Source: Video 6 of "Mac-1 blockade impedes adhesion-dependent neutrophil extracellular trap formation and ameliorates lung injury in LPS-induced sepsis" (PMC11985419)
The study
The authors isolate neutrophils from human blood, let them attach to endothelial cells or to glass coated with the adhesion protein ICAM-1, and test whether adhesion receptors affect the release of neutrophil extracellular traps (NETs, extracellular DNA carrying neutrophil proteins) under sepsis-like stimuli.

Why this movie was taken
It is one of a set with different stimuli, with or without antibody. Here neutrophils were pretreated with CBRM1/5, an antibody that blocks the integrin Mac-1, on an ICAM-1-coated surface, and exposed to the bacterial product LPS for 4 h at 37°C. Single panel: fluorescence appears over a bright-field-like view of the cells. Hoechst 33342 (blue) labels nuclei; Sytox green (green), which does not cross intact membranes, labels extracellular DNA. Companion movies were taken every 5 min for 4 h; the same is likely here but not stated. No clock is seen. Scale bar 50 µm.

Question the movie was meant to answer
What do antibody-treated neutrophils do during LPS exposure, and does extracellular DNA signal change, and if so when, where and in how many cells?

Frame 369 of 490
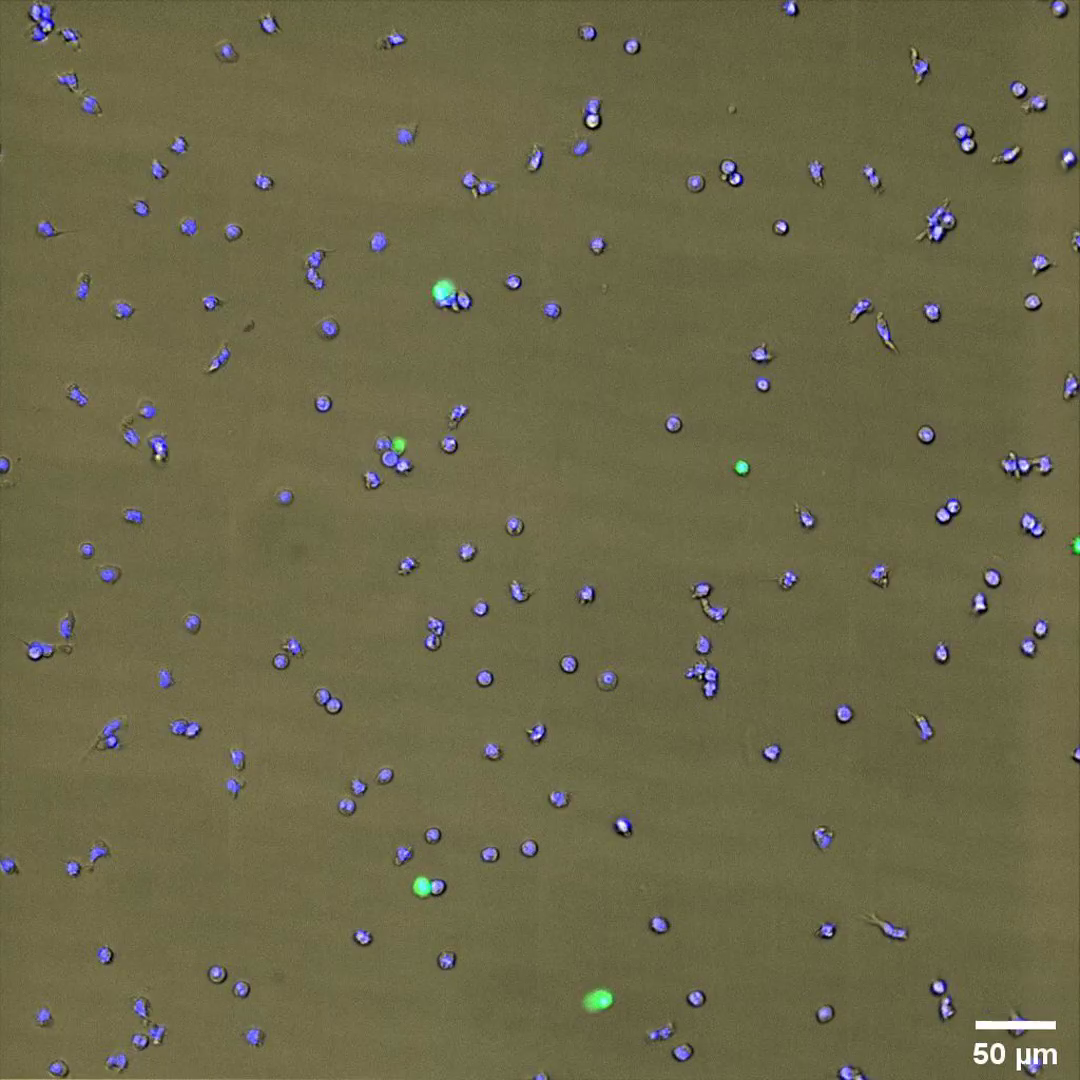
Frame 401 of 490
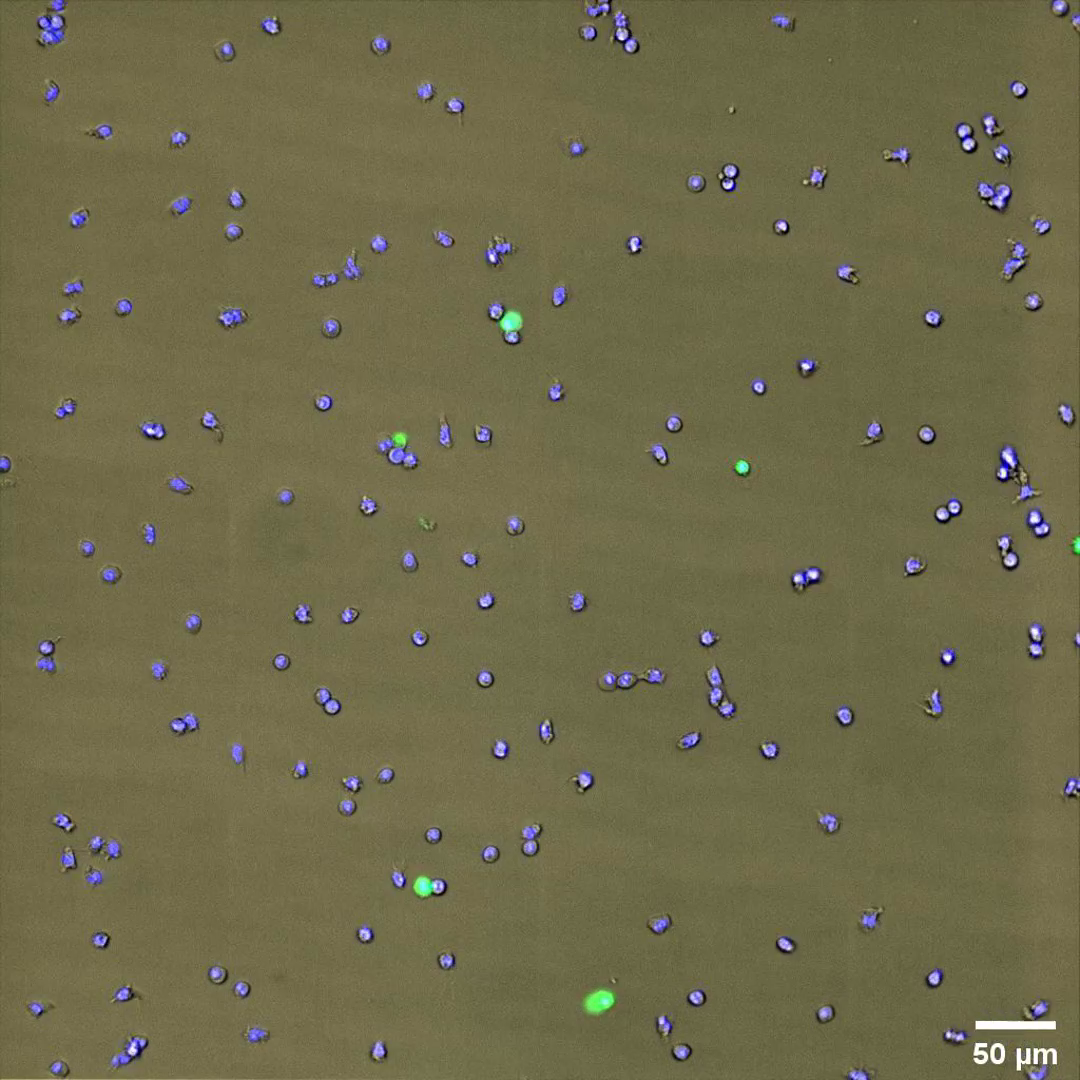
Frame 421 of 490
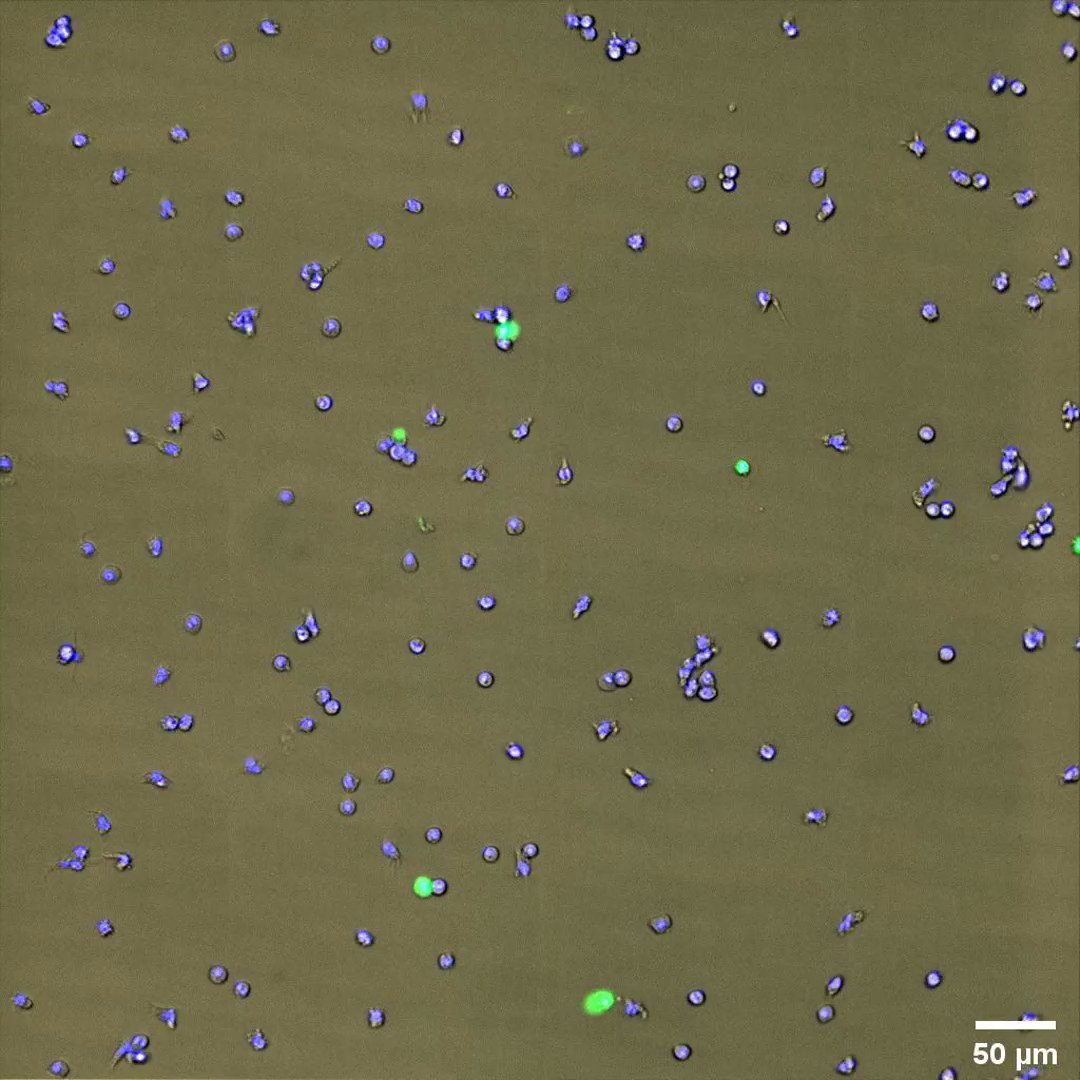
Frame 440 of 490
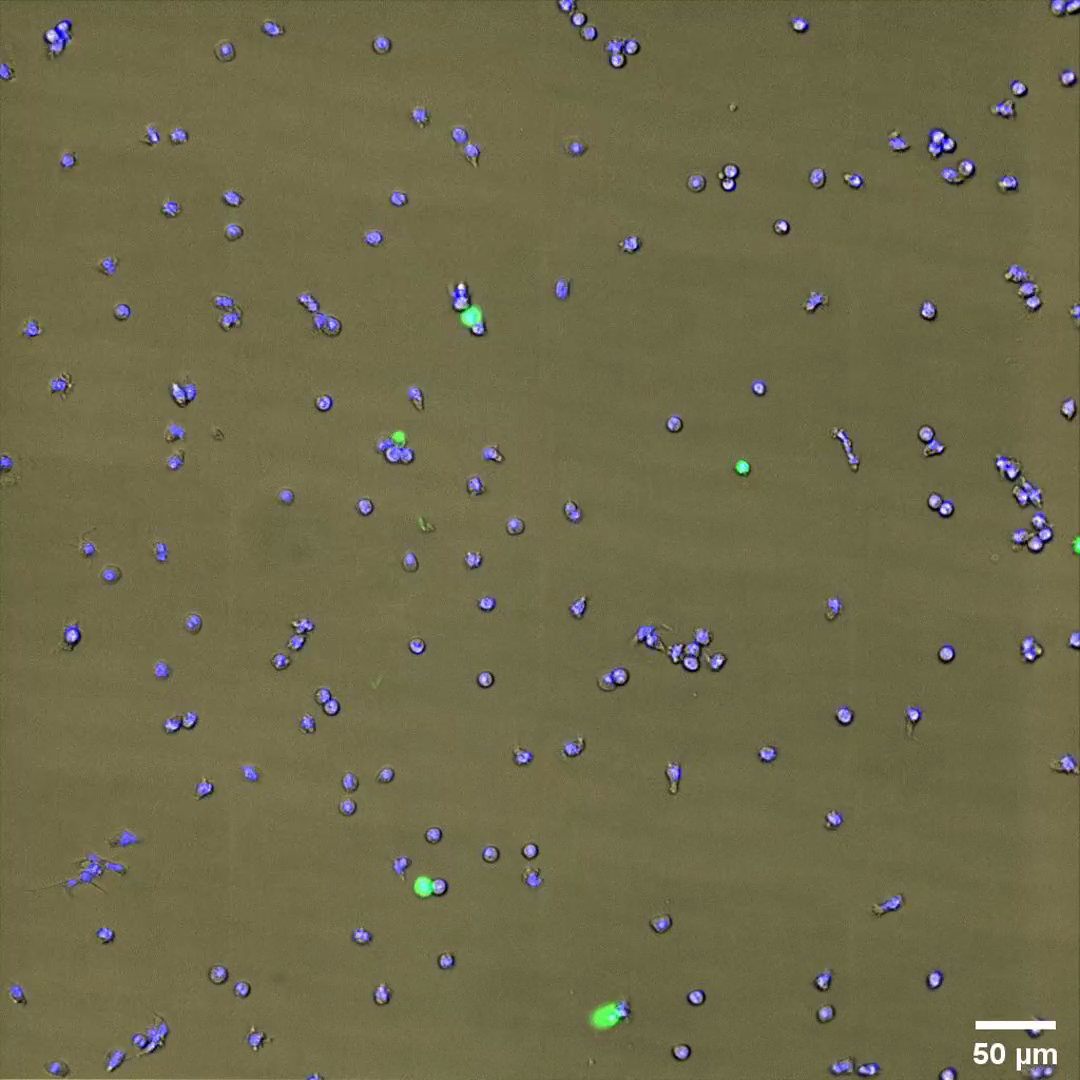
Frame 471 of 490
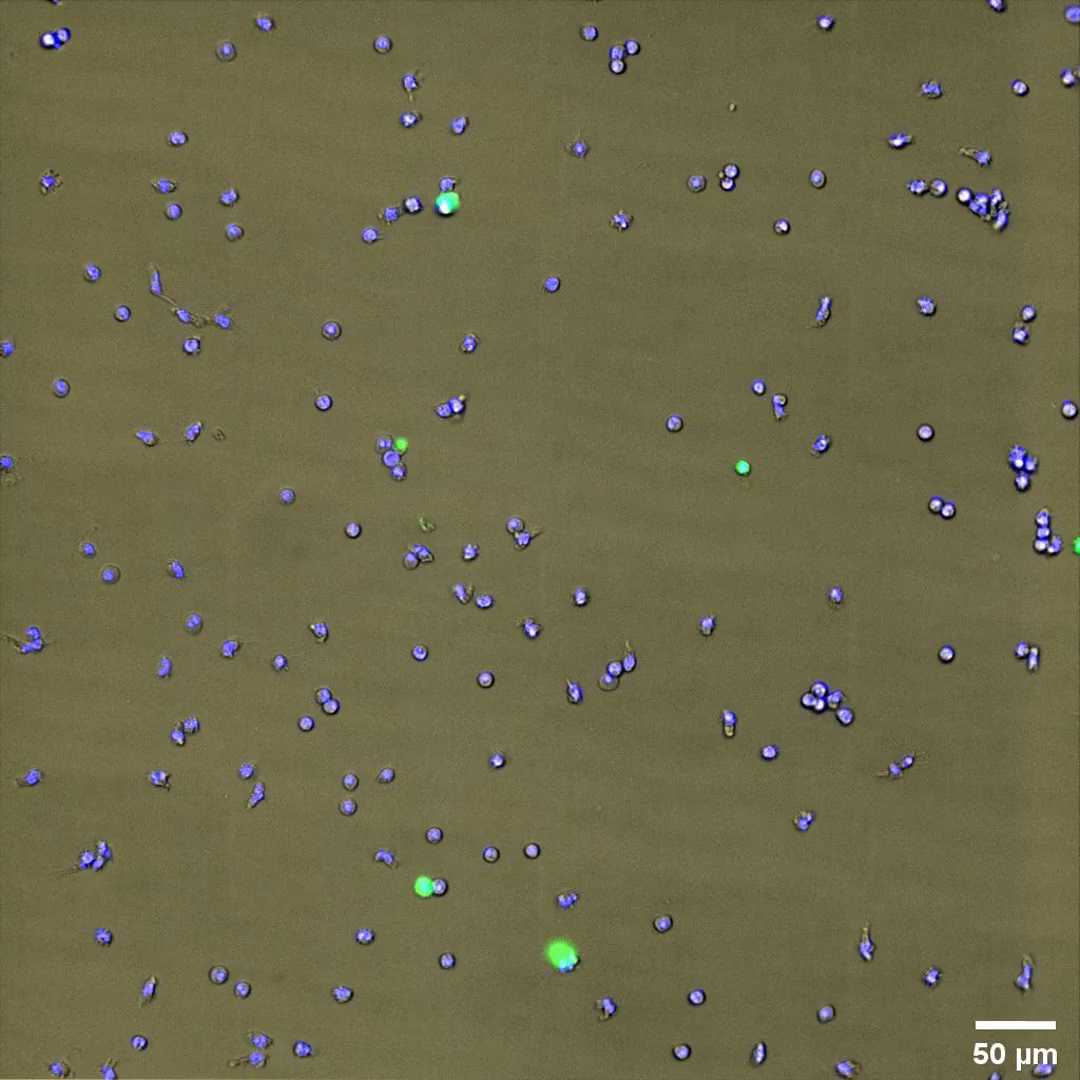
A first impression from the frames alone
A swollen corpse becomes the core of a travelling rosette of live neutrophils. Seen: after about 3 h in place, the smooth Sytox-positive body moves repeatedly and reverses direction. First it goes away from its origin, then back and toward the top of the field, with about two to four Sytox-negative cells against it in the sampled frames and no DNA trail. Individual visitors to corpses earlier mostly left within one update, but this body is attended for about an hour. Inference: cells may be tugging on a shared, poorly anchored and perhaps sticky object, so each reversal reflects which attendant is winning. If so, dead neutrophils can be redistributed far from where they died. This could be a step before engulfment, a failed swarm, or only mechanical trapping of crawlers. It is not known whether the same individuals stay attached.

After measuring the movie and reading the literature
Crawling neutrophils drag dead neutrophils around
Some dead, DNA-stained neutrophils were hauled tens of micrometres back and forth by crawling live neutrophils that touched them, in one case with only one live cell visible, while untouched ones in the same movie stayed put.

The causal tests are missing: no beads, adhesion block or motility inhibitor, and 5 min between images. What follows is association and timing. The test for a steadily leading cell came out against it.

The first reader saw a dead neutrophil become the core of a moving group of live cells. The movement is real. The 490 frames hold 49 images. The Sytox-positive body was nearly still for about 40 min, then from t36 took steps up to 38 um, a path of 231 um and a net shift of 71 um, with 5 of 12 turns sharper than 100 degrees and live cells touching it throughout. It had moved earlier too, so 'three hours in place' is wrong. The background is still and untouched bodies made 0 of 102 steps over 5 um.

The same movie offers a cleaner case. A second dead cell lay still for an hour. A neutrophil was 6.5 um away at t42; by t43 it was in contact and the body had moved. It then travelled 12-34 um per image, reversing, with only one live cell visible and twice a stretched link between them. This is one body and six steps, but it shows that a rosette is not needed. Tug-of-war may still add to the focal body's reversals. In all, 2 of 6 bodies were transported; one with a resting neighbour stayed put.

Without antibody, 4 of 14 objects in Video 3 were carried repeatedly; two more that passed my threshold were a small shift and a body stuck to an aggregate. One of 16 in Video 4 was carried briefly, and none of 49 in the PMA movie, where live cells do not crawl. One movie per condition cannot separate motility from stimulus. Video 7 has a moving DNA clump for which drift is not excluded. The few untouched steps over 5 um elsewhere are a body at the field edge (Video 4) and mask merges (Video 5).

Before large steps the attendants tend to lie on the side toward which the body goes, in two Video 6 bodies and weakly to moderately in five Video 3 bodies. Afterwards that alignment is about zero or reversed. Pulling is therefore an inference. Recruitment is unproven: crowding exceeds chance at the focal body only. Engulfment was not seen.

The text passages, Figures 2 and 3 and the supplement text do not mention it; the picture of Figure S5 could not be displayed. Dictyostelium cells drag particles in the same way. New here are the carrier and the cargo, as far as ten searches can tell. Endpoint positions of Sytox-positive bodies may not mark where cells died.

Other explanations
1. Tug-of-war sets the reversals (first reader). Cells often sit on opposite sides of the focal body, so it may contribute (0.4). As a requirement 0.1: the bottom body reverses with one visible live cell (1 body, 6 steps). A second cell hidden under the green is not fully excluded.
2. Flow, stage drift or loose debris. Still registration, 0 of 102 untouched steps, and motion starting with contact speak against it. 0.02 for Video 6; open for Video 7.
3. The body still crawls. It swells, gains Sytox signal and rests for an hour until touched (bottom body). 0.05.
4. Specific recruitment or failed swarm. For: nuclei near the focal body exceed random, 1.77 against 0.35. Against: bottom body 0.38 against 0.37; the focal count stays at 1-3. Contact during carrying also raises this count. 0.15.
5. Early engulfment. Green area of the focal body is 355 px at t36 and 354 at t48; no ingestion seen. 0.1.
6. Mac-1 blockade makes corpses loose. Against as a requirement: 4 of 14 objects are carried without antibody in Video 3. An effect on frequency or distance is not testable. 0.1.

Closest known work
PMC6364505 (opened), nearest: Dictyostelium cells as 'trucks'. Same: crawling amoeboid cells collide with and drag particles; one cell moves cargo up to five times its size; several move one particle together; dropped cargo is picked up by others; leukocytes are named as a prospect. Left as new: human neutrophils as carriers and a dead neutrophil as cargo.
PMC8298094 (opened): zebrafish swarms round a chromatin-releasing pioneer neutrophil. Same: live neutrophils round a DNA-releasing one. Differs: tissue, persistent swarm centre; no carrying in the passages read.
PMC10980821 (opened): NETotic cells induce NETosis in nearby naive cells. Same: live-dead contact. Differs: no transport in the passages read.
PMC10787834 (not opened; opening): neutrophils clear apoptotic neutrophils; engulfment not seen here.
PMC6746390 (not opened; opening): conidia passed from neutrophils to macrophages; different cargo.

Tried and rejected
Flow and drift: rejected for Video 6, not for Video 7.
Antibody as a requirement: rejected (Video 3).
Contact alone as sufficient: rejected.
3 h stationary phase: rejected.
Leading cell after the step: came out against.
First statement that the bottom cell touched at t42: corrected; 6.5 um away.
First count of 6 of 14 in Video 3: lowered to 4 after viewing all six; one moved at most 9.2 um from its start and one was stuck to a large aggregate.
First statement of no carrying in Video 4: corrected; a corpse with a crawling cell at its edge moved 8.8 and 13.0 um in two images.
Five Video 5 steps over 5 um: green bodies merging in the mask.
Pooled direction test: replaced by the per-object test because mask merges and jitter entered it. Contact counts are per blue blob, can merge touching cells and miss cells under the green halo (none counted for the bottom body at t47 although one is visible). Steps within a body are not independent; no p value is given.

